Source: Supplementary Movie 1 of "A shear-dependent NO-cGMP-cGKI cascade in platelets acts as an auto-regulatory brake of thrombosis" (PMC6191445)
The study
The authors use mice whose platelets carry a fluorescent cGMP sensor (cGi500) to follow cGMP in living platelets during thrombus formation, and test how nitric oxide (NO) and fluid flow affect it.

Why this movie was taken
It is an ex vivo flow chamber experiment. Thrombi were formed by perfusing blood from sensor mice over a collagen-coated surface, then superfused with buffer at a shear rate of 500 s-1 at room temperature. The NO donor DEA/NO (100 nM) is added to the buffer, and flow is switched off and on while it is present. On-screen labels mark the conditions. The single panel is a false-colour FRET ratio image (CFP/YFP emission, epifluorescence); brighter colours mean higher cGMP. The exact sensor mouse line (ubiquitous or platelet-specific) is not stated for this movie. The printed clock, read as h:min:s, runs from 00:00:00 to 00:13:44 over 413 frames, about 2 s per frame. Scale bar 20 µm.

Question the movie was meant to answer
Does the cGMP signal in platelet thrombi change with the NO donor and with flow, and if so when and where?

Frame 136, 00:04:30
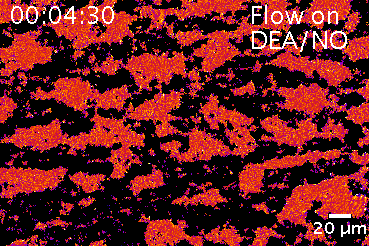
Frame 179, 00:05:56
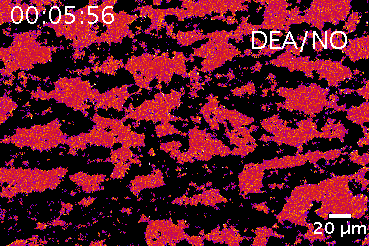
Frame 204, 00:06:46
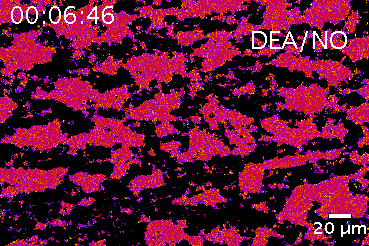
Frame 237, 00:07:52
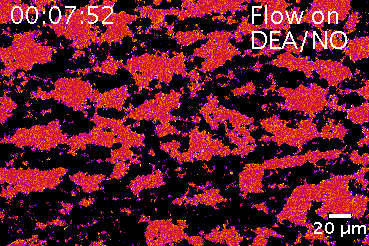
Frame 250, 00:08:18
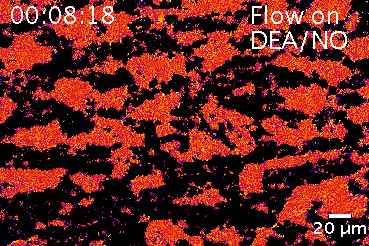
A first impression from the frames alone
Donor in still buffer does not sustain or rebuild cGMP. Seen: after the stop the ratio settles near pre-donor level and shows no rebound for about 90 s; the second stop gives the same for more than 3 min (frames 312-413). Established: DEA/NO should go on releasing NO at room temperature. Inference: NO must be removed about as fast as it is released, by platelets, chamber material or other sinks, or the unsheared cyclase must respond poorly to it. A strong local NO sink in a thrombus would itself be notable, because it would mean a thrombus in stagnant blood escapes NO inhibition.

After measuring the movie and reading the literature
Platelet cGMP stays low without flow despite donor
In this one recording, when buffer containing a nitric oxide donor stops flowing over platelet clots, the cGMP signal in all 28 clots measured falls within seconds and does not recover until flow returns; the paper already reports this, and a reviewer had already asked whether nitric oxide was simply running out.

The decisive test, measuring NO while flow is stopped, was not done by the authors and cannot be done from this movie. So the cause below is inference; only the behaviour of the signal is seen.

Platelet clots in a flow chamber make cGMP when buffer carrying the NO donor DEA/NO flows over them. The first reader noticed that the same donor in still buffer neither sustains nor rebuilds the signal. That is confirmed in one recording with two stops. The ratio index rises from 102 to 126 with donor, falls to 104 in the first stop, reaches 128 on restart and falls to 105.5 in the second. At least 75% of the response is lost in 28 of 28 thrombi in both stops, and a rebound above 5% occurs in 0 of 28. Thrombi, edges, cores and small objects fall together within about half a second.

Some measurements are less tidy. All 28 thrombi stay slightly above their pre-donor level, which drift could explain but residual cGMP could too. In the second stop 6 of 28 creep up and 4 creep down. The residue is larger towards the right of the field (rho about -0.85 for fraction lost), for optical or biological reasons I cannot separate.

The paper reports the observation directly, 'although DEA/NO was still present', and plots it repeatedly. It is not new.

The reader's explanation is an either/or, NO removal or a poorly responsive unsheared cyclase. Reviewer 1 asked for NO measurements on exactly this point; none were made. For shear: NO-GC stimulators also give flow-sensitive signals, and sparse single platelets behave like thrombi. Against a strict shear need: unstirred suspended platelets do respond to 50 nM donor, blockers of known mechanosensors do nothing, and the 'static' VASP control was a test tube. For depletion: a diffusion model allows it, but only with an assumed sink, and a weak sink would not suffice. Smooth muscle cells lose the NO-donor signal but not the CNP signal after a stop, which fits either cause.

A strong sink inside each thrombus, the reader's most striking idea, is disfavoured: loss is unrelated to thrombus size and the effect exists in smooth muscle cells without thrombi. A chamber-wide loss of NO stays open.

I put shear-sensitised cyclase at about 45%, NO depletion at about 40%, the rest mostly a mixture. Movie 2 has no donor stop. What remains is a useful control already requested in review, not a new finding.

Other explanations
1. NO depletion in the still chamber, main cause (about 40%, inferred). For: ibidi chambers 0.1 or 0.2 mm high. With a recalled, unchecked DEA/NO half-life (16 min) and 1.5 NO per donor, release is only about 0.11 nM/s. A 1D model with an ASSUMED wall sink of 30 µm/s drops surface NO to 9-23% in 10 s; but 1 µm/s leaves about 90%, with 11-22 nM at steady state, so the model shows possibility only. Flow would also carry in NO accumulated upstream, an answer to the authors' objection. In smooth muscle cells the DEA/NO signal falls after a stop but the CNP signal does not (Supp. Fig. 6a), which fits loss of NO as well as NO-GC shear sensing. Against: stimulator and sparse single-platelet data. The restart lag (about 9 s from label to 10%) is one event with unknown pump timing.
2. A strong sink inside each thrombus (under 10%). Against: loss unrelated to thrombus size in 28 thrombi, edge/core and small objects fall together, and smooth muscle cells show the effect without thrombi. Epifluorescence averages depth, so not decisive.
3. Donor exhausted (<5%): argued against by the recalled half-life; restart also brings fresh buffer, so it does not test this.
4. Desensitisation (<5% at 100 nM): second peak 127.8 vs 126.0; real at 500 nM.
5. Optical or display artefact (<3%) for the main fall: CFP and YFP move oppositely (Fig. 1b). The left-right gradient of the residue may well be optical.
The remainder is a mixture of shear and supply.

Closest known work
Nearest, opened: PMC6191445, the source itself. Same movie, same observation, and the NO-depletion question in its review file; it concludes for shear. Nothing is left as new in the observation; what is left is only an undone control (NO measured during a stop).
PMC4565127 (opened): same group's 2015 abstract; NO-triggered cGMP in thrombi under flow; no flow stops reported.
PMC7260148 (opened by keyword): cGMP review; nothing on shear in the passages returned.
PMC4236120 (not opened; abstract opening): model of haemodynamics and scavengers governing NO transport in aorta; same transport idea, no platelet thrombi or donor.
PMC535342 (not opened): platelet-derived NO in a parallel-plate collagen chamber.
None of the 10 searches returned a paper measuring NO in a stopped donor chamber over thrombi; searches cover titles and abstracts of open papers only.

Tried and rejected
Rebound: 0/28 thrombi above 5% in either stop; small upward creep >2 SE in 6/28 and downward in 4/28 in stop 2, reported but not taken as rebound.
Thrombus-local sink: no dependence on size for loss or slope; half-fall times show only weak uncorrected position correlations (stop 1, x rho -0.46, p 0.013; y -0.43, p 0.021, of 9 tests) over sub-second spread.
Left-right gradient of the residue (rho -0.84, -0.85): strong, unexplained; no raw CFP/YFP to tell illumination or drift from biology.
Restart lag as a transport signature: one event, label and pump timing unknown; Fig. 2j also shows a short lag.
Platelet NO consumption rates: no usable value found, so the sink stays assumed.
Corrected from my first version: it said 9 searches (there were 10), and 'uniform' now applies to timing only.

